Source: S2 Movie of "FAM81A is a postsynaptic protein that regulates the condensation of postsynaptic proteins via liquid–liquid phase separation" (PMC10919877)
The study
The authors compared many published protein lists of the postsynaptic density, the protein-rich layer under the receiving membrane of excitatory synapses, and picked out FAM81A, a little-studied protein. They examine where it is found in neurons and in non-neuronal cells, how it behaves there, and which proteins it binds.

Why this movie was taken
To watch FAM81A in HEK293T cells, a human non-neuronal line that hardly expresses synaptic proteins. Living cells were transfected with mouse FAM81A fused to GFP; no drug treatment is mentioned. Single greyscale panel: brightness is the FAM81A-GFP signal. Each frame is a maximum projection of 3 slices 1 µm apart, taken with a 60x objective at 37°C and 5% CO2. Images were taken every 5 s; the printed number runs from 0 to 595, which fits seconds (about 10 min), though no unit is visible. No scale bar is visible in the frames supplied.

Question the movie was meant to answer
How is FAM81A-GFP distributed in these cells, and does its distribution, or the shape and position of any bright structures, change over time?

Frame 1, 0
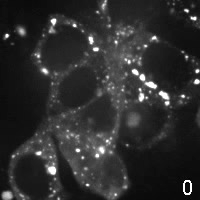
These HEK293T cells are making a postsynaptic protein almost without its usual partners. At an excitatory synapse, scaffolds such as PSD-95 bind one another and receptors through many weak contacts, building a dense layer with no membrane around it. FAM81A is predicted to contain coiled coils, which often let proteins self-associate, so the test is whether it gathers into bodies on its own and whether those bodies behave as liquid, solid or vesicle-bound material.

FAM81A-GFP is already unevenly distributed: a faint cytoplasmic pool coexists with many small puncta and fewer, much brighter bodies. The large dark ovals are most likely nuclei, from which the protein is largely excluded, leaving the puncta in the thin cytoplasm around them. Cells differ, probably through expression level: one has a row of large bodies beside its nucleus, some elongated or apparently touching, while the elongated cell below has more diffuse signal and mostly smaller puncta.

Elongated bodies could be droplets caught fusing, neighbours squeezed into narrow cytoplasm, aggregates, or clustered endosomes or lysosomes; overlap in the projection could also mimic contact. One still cannot separate these. Fusion followed by rounding would favour liquid, whereas contact with fixed shapes would favour solid clusters or tethered organelles.

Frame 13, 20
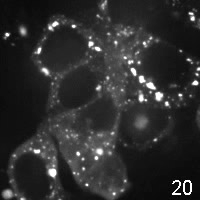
The FAM81A bodies are mobile and change outline within seconds, so they are not locked in place, but no clear-cut fusion has occurred yet. Beside the nucleus, the large bodies keep their order in the row while shifting and turning. The elongated one near the row's end becomes a more compact, lobed body over about 10 s and its small neighbour separates from it. That could be a soft body relaxing, or several tethered bodies rotating in projection; the persisting lobes argue against complete, droplet-like rounding so far. In the elongated cell, the largest body now looks rounder, yet the small body beside it stays separate.

Many small puncta rearrange more than the large bodies, probably because small particles diffuse more easily through crowded cytoplasm, although motor-driven vesicles would also move. The bright pair at the top of the upper-left cell swings around the nuclear edge and stays two-lobed, so contact alone does not guarantee merging. The brightening of a body beside the central nucleus may only be movement into focus.

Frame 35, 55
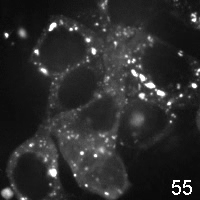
The top of the upper-left cell gives the best candidate so far for FAM81A bodies merging. The two-lobed body there joins others strung along the nuclear edge, forms one continuous curved body by clock 40, then shortens into a compact oval by 55. Coalescence followed by surface-tension-driven shortening would do this over such seconds, and would suggest liquid-like material. It is still not fully round, and a tethered chain turning in projection could look similar.

The large bodies beside the other nucleus argue for caution: they stay in order and separate despite near contact. The body near the row's end stretches again along the nuclear edge by clock 30, so its earlier compaction was probably rotation or reversible deformation, not lasting relaxation. Narrow cytoplasm may shape these bodies, while a more viscous or gel-like interior, or a membrane, could prevent merging.

The elongated cell's largest body fades into a blur, probably leaving the focal slices rather than dissolving.

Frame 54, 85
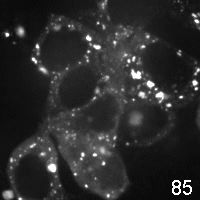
The large FAM81A bodies now meet and part, so touching does not commit them to merging. At the upper end of the row beside the nucleus, two neighbours draw together by clock 70, show a dark gap again at 80 while swinging side by side, and by 85 press into one lobed mass. Liquid droplets of low viscosity would probably have joined and rounded in this time. Reversible contact fits viscous or gel-like bodies, or membrane-bound organelles, although overlap in the projection could mimic the contact.

The next body along shortens to a compact oval over about 15 s, as relaxation or rotation could do; having stretched before, it may do so again. The row itself is breaking up as its members shift, and the body at its lower end gains a thin tail, perhaps a small neighbour attaching.

The merger candidate in the upper-left cell becomes nearly round at 70, with a length about 1.2 times its width, down from about 2.5 at 40. Slow relaxation of fused, viscous material would follow this course. It dims in the same step and blurs afterwards, most likely leaving focus, so lasting rounding cannot be confirmed.

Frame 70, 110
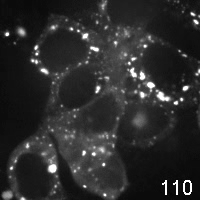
The FAM81A bodies now reverse a contact that had looked like a merger. The lobed mass at the upper end of the row is pulled apart: its bridge thins by clock 95, a dark gap opens by 100, and two elongated bodies have moved further apart by 110. They had therefore pressed together without joining irreversibly, as gel-like or membrane-bound bodies might, with cytoplasmic flow or motors probably separating them. Overlap at different depths remains possible.

At the lower end, the tail seen at 85 is gone by 90, so it was a passing contact. A blurred neighbour there sharpens against the large body, yet the two remain distinct lobes. Across the same nucleus, a large body jumps along the nuclear edge between 100 and 105 after moving little, which favours intermittent pushing or transport over simple diffusion.

The upper-left merger candidate remains a faint glow from 90 to 105 and has only begun to sharpen at 110, still dim and blurred. Its slightly elongated outline therefore says little about whether it rounded.

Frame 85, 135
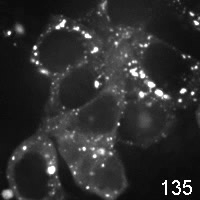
Small FAM81A bodies may join large ones within seconds, while other touching pairs turn as units without rounding. Beside the central nucleus, a two-lobed body resolves by clock 115 into a large body with a small satellite, which stays attached or very close until 130. By 135 only a compact oval remains there. Fusion with a liquid-like body could explain this, but the satellite could also have swung behind its partner or left focus, and its earlier near-separation makes renewed parting possible.

At the right edge of the upper-left nucleus, a rod-like body keeps its elongated, unequal-lobed form while reversing its tilt. A low-viscosity droplet should probably round up over 25 s, so this fits a gel-like body or tethered particles turned by cytoplasmic motion. Along the same nuclear edge, beads line up and regroup, and the top body reappears bright but still lobed.

In the row, the recently parted upper pair nears contact again, which supports reversible association.

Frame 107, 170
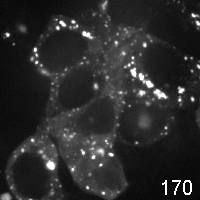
The FAM81A bodies are carried in jumps, then reassemble into lobed chains instead of rounding into single droplets. At the right edge of the upper-left nucleus, the rod-like body swings upright and barely travels until 155. By 160 it has left that place, and a matching body lies against the next one along the nuclear edge. At 170 they form a lobed chain. Such a pause and sudden shift suggests motor transport or a cytoplasmic push, although a body moving through focus could mimic it.

At the top of the same cell, the large two-lobed body has come apart into an oval and a smaller bead, weakening the earlier merger reading. In the row, the upper pair touches around 150 and is distinct again by 170, so contact remains reversible.

Beside the central nucleus, the body dims abruptly at 150, looks fragmented, and partly recovers by 160. Defocus is likelier than dissolution. Faint side material at 135–145 means my earlier suggestion of satellite fusion is poorly supported.

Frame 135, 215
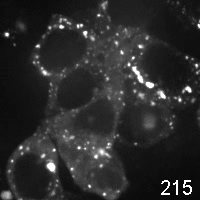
The FAM81A bodies keep exchanging partners, splitting and rejoining within 5–10 s, so the row beside the nucleus is a shifting assembly of separable units. The lobed cluster at its lower end stretches into a fork at 175 and splits by 180, with one part sitting against the next body up the row. By 190 an elongated body lies there again, but a fainter lobe shows beside it from 200. The upper pair stays apart until 205, then lies end to end as a continuous rod at 215. Given their earlier partings, this is contact, not yet fusion.

To the right of the row, a lobed body becomes compact by 175, then extends and bends into an arch from 200. That suggests deformable material or flexibly linked particles, probably pulled or squeezed by the cytoplasm.

In the upper-left cell, the lobed chain formed by 170 separates again into a bright body and a dimmer one. Beside the central nucleus, the body has nearly vanished since 190; it probably left focus, though dispersal cannot be excluded.

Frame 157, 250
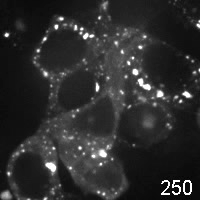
The row of FAM81A bodies briefly gathers into a nearly continuous chain, then comes apart again, so even end-to-end contact among several bodies does not commit them to fusing. The rod formed by the upper pair meets the next body at 220, and the chain reaches the lowest body by 225. At 230 the top body has detached as a compact oval, confirming that the rod at 215 was contact, not fusion. The middle two stay joined but kinked and lobed through 250, as slowly merging viscous material, or bodies simply adhering, would.

The lowest body is the better coalescence candidate: it resolves into two lobes at 225, becomes compact by 230 and remains so to 250. Rotation could still hide a lobe.

Beside the central nucleus, a bright elongated body reappears abruptly at 240. Return to focus explains this better than reassembly within 5 s, making the dispersal I allowed earlier unlikely. In the lower-left cell, the large rounded body shows a side lobe by 250, through attachment or rotation.

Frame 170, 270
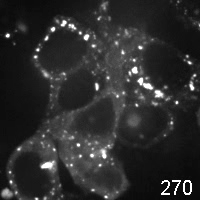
The largest FAM81A bodies lose their rounded outlines within about 20 s, which weakens the case for coalescence. The lowest body in the row, which I called the better coalescence candidate, stretches along the nuclear edge by 255, lines up with smaller beads at 260 and is an irregular, lobed cluster at 270; its compact phase was therefore not lasting rounding. The largest bodies of the lower-left and elongated cells likewise become a bar and a two-lobed body. Cytoplasmic pulling or squeezing of soft material could do this, as could clusters turning to show hidden lobes.

The row's middle pair stays in contact with its notch intact, so any merging there is slow or blocked. Beside the central nucleus, the rod keeps its elongated form for 30 s, which argues against a freely relaxing, low-viscosity droplet.

Across the nucleus from the row, a large body shifts along the nuclear edge by 260, briefly trailing a faint tail, then forms a curved chain by 270. Transport and regrouping fit best. In the cell below the row, the large blurred body lying over the dark nuclear area also moves. It slides about a quarter of that area's width toward one edge by 270, mostly after 265, without breaking up. A cytoplasmic push above or below the nucleus, or turning of the nucleus itself, could carry it.

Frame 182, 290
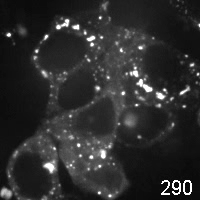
A large FAM81A body appears to be drawn out as it moves, which makes force from the cytoplasm a likelier cause of these changing shapes than surface tension alone. Across the nucleus from the row, the curved chain regroups into a short, upright rod by 280. It stays near that place until 285, then by 290 a thin, knobbed streak lies closer to the row's lower end. A motor or local flow probably pulled soft material or a string of beads, though movement between the projected slices could exaggerate the length.

The row's lowest body stretches along the nuclear edge through 280, touching a bead at its tip, then shortens by 290 with the beads separate, so its elongation is again reversible. The middle pair keeps its notch, making any fusion slow or blocked.

In the upper-left cell, the top bodies link into an arch at 280, separate into beads by 285 and regroup as a zigzag cluster. The central rod becomes a dimmer spot, probably by tilting or leaving focus.

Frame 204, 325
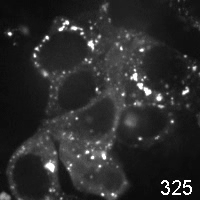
The FAM81A bodies keep recruiting neighbours into clusters without rounding up. At the right edge of the upper-left nucleus, the two-lobed body becomes compact by 295 while a bead sits just below it. By 305 an upright, lobed body occupies this place, probably including that bead, and by 325 it is an irregular cluster with beads at its side. Low-viscosity droplets should have relaxed over these 20 s; adhering gel-like bodies or tethered vesicles would fit better.

The streak across the nucleus from the row shortens by about 310 and remains a lobed body at 325, so its stretching was largely reversible. Recoil of soft material, regrouping beads or tilting could each explain this. In the row, the middle pair has almost parted at its notch, arguing against slow fusion. The lowest body is rounder again, but its earlier reversals make lasting relaxation doubtful.

Beside the central nucleus, a narrow rod moves along the nuclear edge by 305, supporting persistence of the body that seemed to vanish earlier.

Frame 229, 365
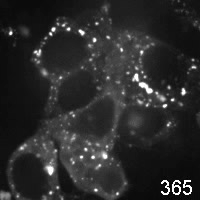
The upper-left cell's FAM81A clusters come apart into beads, showing that they were reversible assemblies rather than fused droplets. The cluster at the right nuclear edge opens into a short line by 330 and scatters into smaller spots by 335. Beads line up there again at 345, but by 365 one compact body lies farther up with dimmer beads below. The top-left cluster gathers at 335, then splits by 355 and spreads along the nuclear edge as separate beads by 365. Such rapid separation suggests weak adhesion or tethered vesicles pulled apart by motors or flow; some dim beads may simply have left focus.

In the row, the middle pair that almost parted has rejoined into a notched bar, so its notch was not a step toward permanent separation. The lowest body stretches, then blurs, probably through defocus. The lower-left cell's large body stays nearly in place, so mobility differs between bodies, perhaps through size or local confinement.

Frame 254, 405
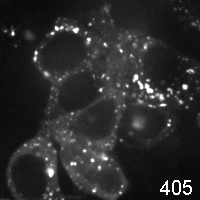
The longest-lasting contact between large FAM81A bodies ends without fusion. In the row beside the nucleus, the middle pair remains a notched, increasingly lobed bar until 395. By 405 it has separated at a dark gap, its upper part leaning toward the top body as a narrow rod and its lower part still two-lobed. A partnership maintained, with near-partings, since about 220 is therefore reversible, which fits adhesive, gel-like bodies or membrane-bound organelles better than low-viscosity droplets. The row's blurred lowest body sharpens again, supporting defocus over dissolution.

At the left edge of the upper-left nucleus, an irregular cluster compacts by 370, draws out into a rod by 390 and becomes two beads at 405. Pulling by motors or flow could separate a cluster this way, though unmasking of two existing beads is equally possible.

Across the nucleus from the row, by contrast, a lobed body becomes nearly round by 390–405. This could be slow relaxation, but rotation or tighter packing remains possible.

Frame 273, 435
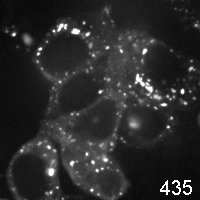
The FAM81A bodies re-form the chain beside the nucleus, so their association is repeatedly renewable. The upper rod that had leaned away meets the top body by 415, and by 425 the chain runs through the formerly separated middle pair. It stays bent, knobbed and forked at its upper end through 435. Adhesive gel-like bodies or tethered organelles would hold like this, although slow fusion inside the chain cannot be excluded.

In the upper-left cell, a body from the right nuclear edge moves up toward the top group by 415, nearly touches it at 425, then sits apart again by 430. Its neighbour gathers from a lobed cluster into a compact oval by 435, but similar compactions have reversed before.

Across the nucleus from the row, the nearly round body is a narrow oval again, weakening my suggestion of slow relaxation. The central body dims around 415–425 and returns by 435, most likely a focus shift. In the lower-left cell, the large body barely travels, which again points to local confinement.

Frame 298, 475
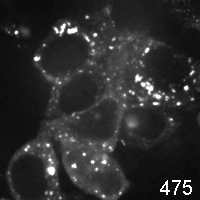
The FAM81A bodies at the left edge of the upper-left nucleus now give a good coalescence candidate. Two separate beads touch by clock 445, form a rod by 455 and shorten through a lobed stage into a compact oval by 475. Fusion and slow relaxation of viscous material would follow this order. However, this site has already passed through rod and bead forms by 405, so tight packing or rotation remains possible.

The same cell's top body shows why caution is needed: its compact oval stretches into a lobed bar by 455–465, then shortens into a notched block, while its neighbour opens into two rods in a V. My earlier compaction there was again temporary.

The chain beside the other nucleus breaks by 460, supporting reversible contact. In the lower-left cell, the large body becomes rounder and stays so from 460, perhaps because this confined body is pulled less. The central body fades by 465, probably through defocus, since it has returned before.

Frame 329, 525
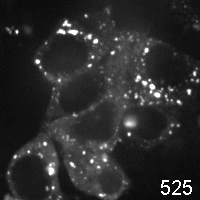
The row of FAM81A bodies beside the nucleus goes from a crowded chain to separate, compact bodies, so the protein can keep distinct units even after prolonged crowding. They are still tightly grouped around 500, but by 525 dark gaps separate several rounder bodies, as expected if each is cohesive but adheres only weakly to its neighbours.

The coalescence candidate at the left edge of the upper-left nucleus strengthens. It stays compact to 495, dims and bends around 500, then becomes nearly round by 520–525, with a length about 1.1 times its width (about 1.3 at 475), while a smaller bead beside it remains separate. Fusion followed by slow relaxation would do this; the bent form at 500 still allows a turning cluster.

In the same cell, the top bodies join into one irregular mass by 505, draw out into a hooked chain at 515 and part into three groups by 525, without rounding. Beads become prominent along the right nuclear edge, probably through transport, with movement into focus adding to the brightening. The lower-left cell's large body stays nearly in place but gains lobed neighbours, so its rounding was not lasting. In the cell below the row, a large blurred body beside the nucleus brightens gradually; it is probably entering focus, though growth is possible.

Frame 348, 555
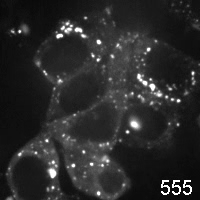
The FAM81A bodies at the top of the upper-left cell break up into many beads, so the bars seen at 525 were probably packed smaller units rather than fused droplets. The bars become a beaded chain by 535–540, part of it bunches into a lobed mass at 545, and by 555 numerous distinct beads crowd there. Elastic bodies or tethered vesicles fit this better than freely merging liquid, although soft material could also be pulled apart.

Along the same cell's right nuclear edge, a bead barely moves until 545, then jumps beside its neighbour by 550, as intermittent motor pulling or a cytoplasmic push would cause. The left-edge coalescence candidate behaves differently from the top bars: it stays compact, at times nearly round, until 550 without splitting. At 555 it dims abruptly to a blurred glow in the same place, as defocus would produce. Fusion remains the simplest reading there, but is unproven.

The row re-forms a lobed chain, renewing contacts lost by 525. Below it, the large body sharpens into a smooth oval while shifting toward the nucleus, favouring entry into focus over growth.

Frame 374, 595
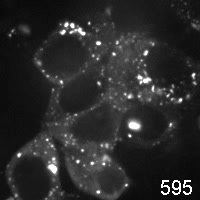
The row of FAM81A bodies breaks at one point while contracting at another, so material that looked like one body is divided again. The large body in the middle of the row extends a knobbed tail by 575–580. By 590 a small rod lies separately below, while the remaining bodies have bunched into a lobed cluster at the row's upper end. Pulling on soft material or on tethered beads, probably by motors or flow, could do this; the tail may also have been a separate neighbour all along.

In the upper-left cell, the top beads regroup into a few rounded bodies and a lobed bar. The left-edge coalescence candidate persists only as a blurred glow, so its fusion stays unproven. Beside the central nucleus, a faint blurred body at 580 sharpens through 585 and is bright by 590 as it moves along the nuclear edge. This shows a body rising into focus, though it may not be the one lost earlier.

Below the row, the large body brightens and broadens into a smooth oval. Focusing alone should sharpen it rather than widen it, but its brightness exceeds the display range, so growth cannot be judged. Over ten minutes, FAM81A thus forms persistent, mobile bodies with reversible contacts; their shapes alone cannot settle whether they are viscous condensates, gel-like clusters or organelle-bound protein.

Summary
FAM81A-GFP collects into many small puncta and fewer large bright bodies in HEK293T cytoplasm, while a dim diffuse pool remains and most of the nuclear area stays dark. Because these cells hardly express synaptic proteins, FAM81A probably gathers by self-association, perhaps through its predicted coiled coils, although binding to organelles or other host proteins is not excluded.

Bodies are present at clock 0 and throughout, so their formation is not seen. They shift, jump, stretch and exchange neighbours within 5–10 s, probably moved by motors or cytoplasmic flow. In the row beside the nucleus, a pair presses together at 85 and separates by 100–110; another stays in contact, with near-partings, from about 220 until it splits by 405. The row rejoins by 425, separates by 525 and breaks again by 590. One site supports fusion: at the left edge of the upper-left nucleus, two beads become a rod (450–455), a compact oval (475) and a nearly round body (520–540), which leaves focus at 555. An earlier candidate is nearly round at 70 but dims in the same step. Viscous condensates, gel-like clusters and organelle-bound protein all remain possible.

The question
The distribution is answered clearly: FAM81A-GFP is concentrated in cytoplasmic puncta and larger bodies, often at nuclear edges, above a diffuse pool (clock 0 and all later frames). The dynamics are answered partly. Positions, outlines and contacts change within seconds (85–110, 220–230, 395–425, 575–590), while the overall punctate pattern persists. In the companion HEK293T movie S3, by contrast, a large ring-and-branch structure keeps its overall form for about ten minutes, so FAM81A-GFP can also form far more fixed material. Test-tube condensates a few micrometres across fuse in about 0.03–2 s (PMC8514506), so the many lasting, reversible contacts here do not look like fast-fusing liquid. Simulated condensates with long-lived bonds can stay unfused (PMC11788481), so absence of fusion does not exclude a condensate. The movie neither proves nor excludes slow liquid behaviour. With only three projected slices, focus changes and overlap can mimic fusion, splitting, growth or loss, and the largest bodies exceed the display range, which can hide boundaries inside them. Molecular exchange and the presence of membranes cannot be judged.

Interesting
1. A large, smooth body in the cell below the row lies blurred over the dark nuclear area at 0, slides to its edge at 255–275 and is bright by 595. Until about 520 its outline narrows as it brightens, with reversals, which fits entry into focus; later broadening cannot be separated from display saturation. It could be a rounded condensate above, below or beside the nucleus, or less likely a nuclear inclusion carried by a turning nucleus. Full z-stacks with nuclear and membrane dyes would test this.

2. Bodies pause and then jump (100–105, 155–160, 545–550). Motor attachment or cytoplasmic pushes could cause this; confidence is moderate, given 5 s sampling. Faster 3D imaging with microtubule and endosome or lysosome markers, with and without nocodazole, would help.

3. The elongated cell keeps more diffuse signal and mostly small puncta, while the row's cell holds several large bodies. Expression level, time since expression began or clearance could set body size; confidence is low. Titrated expression with volumetric measurement of both pools would test this, and FRAP would compare exchange between body sizes.

